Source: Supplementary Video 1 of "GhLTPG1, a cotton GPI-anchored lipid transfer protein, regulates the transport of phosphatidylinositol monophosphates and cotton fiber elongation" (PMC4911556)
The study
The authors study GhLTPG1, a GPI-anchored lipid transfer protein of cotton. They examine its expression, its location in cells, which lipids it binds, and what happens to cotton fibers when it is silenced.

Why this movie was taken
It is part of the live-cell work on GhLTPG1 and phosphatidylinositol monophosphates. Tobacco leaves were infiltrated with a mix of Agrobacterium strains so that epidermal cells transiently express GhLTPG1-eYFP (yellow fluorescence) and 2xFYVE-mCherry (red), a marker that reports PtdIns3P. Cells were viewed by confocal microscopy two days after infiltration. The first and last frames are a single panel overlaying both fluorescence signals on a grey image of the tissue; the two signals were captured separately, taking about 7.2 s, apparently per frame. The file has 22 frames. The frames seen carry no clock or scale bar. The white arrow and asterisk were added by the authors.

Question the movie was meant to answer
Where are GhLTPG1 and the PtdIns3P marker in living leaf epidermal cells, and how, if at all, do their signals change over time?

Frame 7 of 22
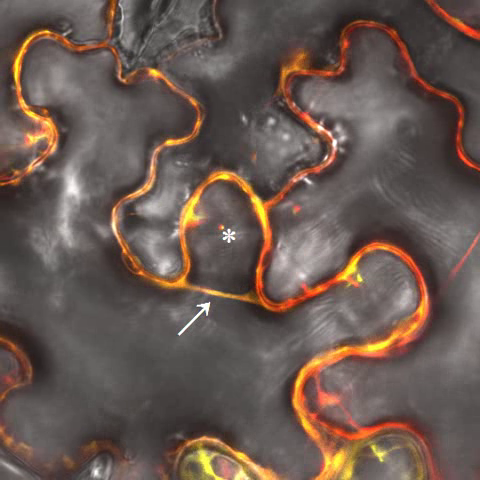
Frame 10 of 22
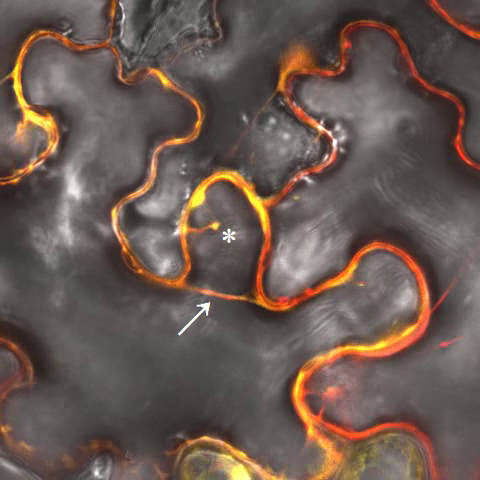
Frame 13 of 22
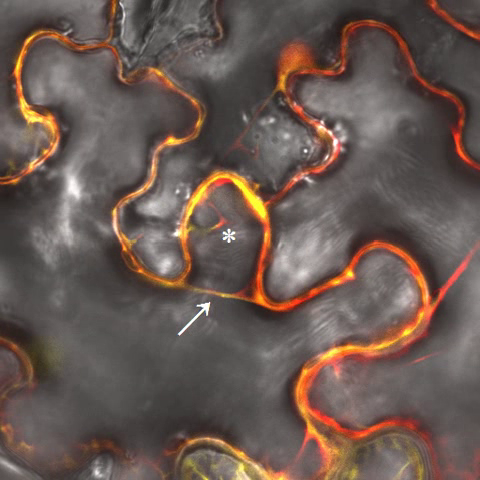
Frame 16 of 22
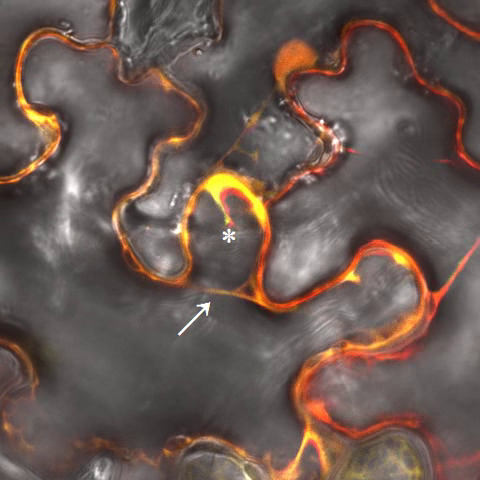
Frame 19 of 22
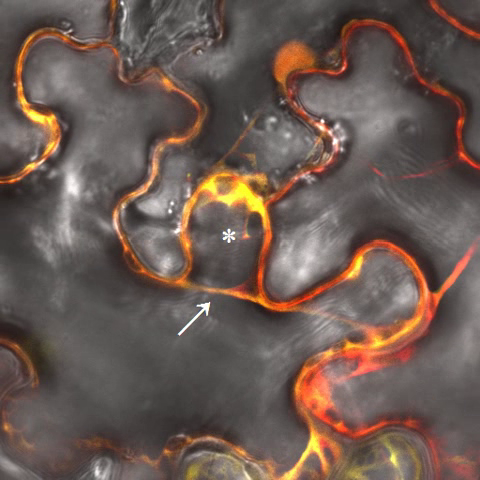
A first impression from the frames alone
A nucleus-like body is filled evenly by both reporters, which a GPI-anchored secretory protein should not do. Seen: a diffuse glow becomes a smooth, rounded, nearly stationary body by about frames 12-16, with GhLTPG1 and 2xFYVE signals filling it at a roughly even ratio and no clear rim, while nearby cytoplasm changes shape. Established: a protein with a signal peptide and GPI anchor enters the ER lumen, whereas small soluble fluorescent proteins, probably including unbound 2xFYVE-mCherry, can enter nuclei. Inference: if this is a nucleus and the fill is real, some eYFP is free or mistargeted, and part of the shared strand and edge signal could be two soluble proteins in the same cytoplasm. A cytoplasmic mass, stacked ER or out-of-focus perinuclear ER would remove the puzzle. This matters because it bears on how all the co-movement is read.

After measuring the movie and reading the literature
Tag of a secreted protein may fill nucleus
In one tobacco leaf cell, the yellow tag on a cotton protein that should sit on the outer cell surface fills a nucleus-like body together with the red lipid marker, so part of the tag may be loose in the cell fluid, although no DNA stain or protein blot tests this.

No DNA marker, z-stack, plant anti-GFP blot or single-reporter control exists here, so neither nuclear identity nor cause is proved. What follows rests on one body in one cell.

GhLTPG1 is predicted to pass through the ER and sit on the outer face of the plasma membrane. Its tag could outline the cell or the nuclear envelope, but should not fill a nucleus.

The observation holds for 1 of 1 in-focus body. A faint wedge grows over frames 4-13 into a smooth body of about 1,200-1,300 square pixels that hardly moves in frames 14-21, with negligible local drift. It probably rises into focus. Both signals are strongest in the core and fall to the edge without a rim. A simulated shell looks hollow at this size, and a real hollow loop nearby is resolved. Yellow-only and red-only structures argue against simple bleed-through.

The ratio is less tidy than first reported. In the core, yellow to red is 0.57-0.60 in 8 of 8 plateau frames. The neck is yellower in all 8 frames and all 25 shifted boxes, which suggests a separate compartment; the right corner gives no such step. The free edge is redder than the core, and frames 7-13 are uneven. Sequential capture of a body moving in depth, or video compression, could cause this, but that is untested.

I infer a nucleus at about 0.75, and both reporters inside it at about 0.65. A cytoplasmic pocket is the main rival.

The paper's images lean the same way. Free eYFP in Fig. 2e gives edges, strands and dim filled bodies. Fig. 2a, labelled full length, has a filled round body, although the legend assigns that panel to a truncated protein. Fig. 5a shows a filled wedge in both separate channels. Against this, the Fig. S3 protoplast shows only edge signal. The authors mention vesicles and nuclear membrane, not nuclear fill.

Methods and primers imply a tag after the GPI signal, an unsuitable position, but this predicts secreted rather than nuclear eYFP; a cytosolic product is also needed. The nearest opened paper tagged wheat TaMs1 internally and saw it at the membrane, with cytosolic signal only without the GPI signal.

Soluble tag is the likeliest cause. For this cell, it means that shared strand and edge signal need not show a GhLTPG1-PtdIns3P complex. It does not disprove membrane localization or in vitro lipid binding. This is an ordinary reporter caveat, not new nuclear biology.

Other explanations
1. Cytoplasmic pocket at a cell corner, 0.20. For: tapers into strands; lies flat on the wall; right-corner ratio overlaps the core. Against: outline stable for 8 frames while neighbouring cytoplasm reshapes; neck yellower in 8 of 8 frames. Would still mean that both reporters share cytoplasm.
2. Stacked or perinuclear ER, 0.10. For: ER would hold GhLTPG1; the authors infer nuclear membrane. Against: no rim in frames 14-21; simulated shells are hollow, though dense stacks and exact polar caps were not simulated; 2xFYVE is not an ER-lumen protein.
3. Bleed-through or autofluorescence, 0.05. Against: yellow-only and red-only pixels coexist. Not excluded by a single-reporter control.
4. Sequential capture or video compression: these likely distort the edge ratio and frames 7-13 while the body is moving in z, but an artefact producing the whole 40 px body for 8 frames is about 0.02.
5. Intact GhLTPG1 truly nuclear, 0.05: not separable here from a cut or mistargeted tag.
Rivals 1-4 compete for identity; 5 competes for cause.

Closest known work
Nearest: PMC6280385, wheat TaMs1, opened. Same: GPI-anchored LTP with a fluorescent tag and unexpected cytosolic signal. Differs: mCherry placed internally after the signal peptide; full length at the plasma membrane; cytosolic signal only in a version without the GPI signal; no nuclear fill in the passages read. Left as new: a nucleus-like filled body with a tag on the full coding region, in 1 cell.
PMC4911556 (source, opened): same construct, read as plasma and nuclear membrane.
PMC3832655, Arabidopsis YFP-LTPG, opened in part: apoplastic; no nuclear pool in the passages read.
PMC7760991, NbLTP1-OFP, opened in part: extracellular plus minor chloroplast; not GPI-anchored.
PMC7084707 and PMC6156462, opened in part: no matching localization.
Searches gave no direct match; they cover titles and abstracts only, so absence is weak.

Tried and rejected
Ratio step at the right corner, claimed from one box, failed box shifting and is dropped. First neck box gave 0.55-0.70, overlapping the core; tighter boxes gave 25 of 25 in 8 of 8 frames. 'Even ratio' for frames 7-13 rejected. Nucleolus: weak spot in frames 15-17 only. Transmission outline: lost in compression noise. Size-filter search for more bodies flagged other thick bright regions, mostly bent cytoplasm and the bottom cells, which it cannot tell from nuclei. The left yellow-only glow is too dim to identify. Fig. 2a and 5a bodies are clipped or nearly so, so they cannot test for a rim. Drift: about 2 px from frame 1 over a larger field, <=0.2 px per frame locally.

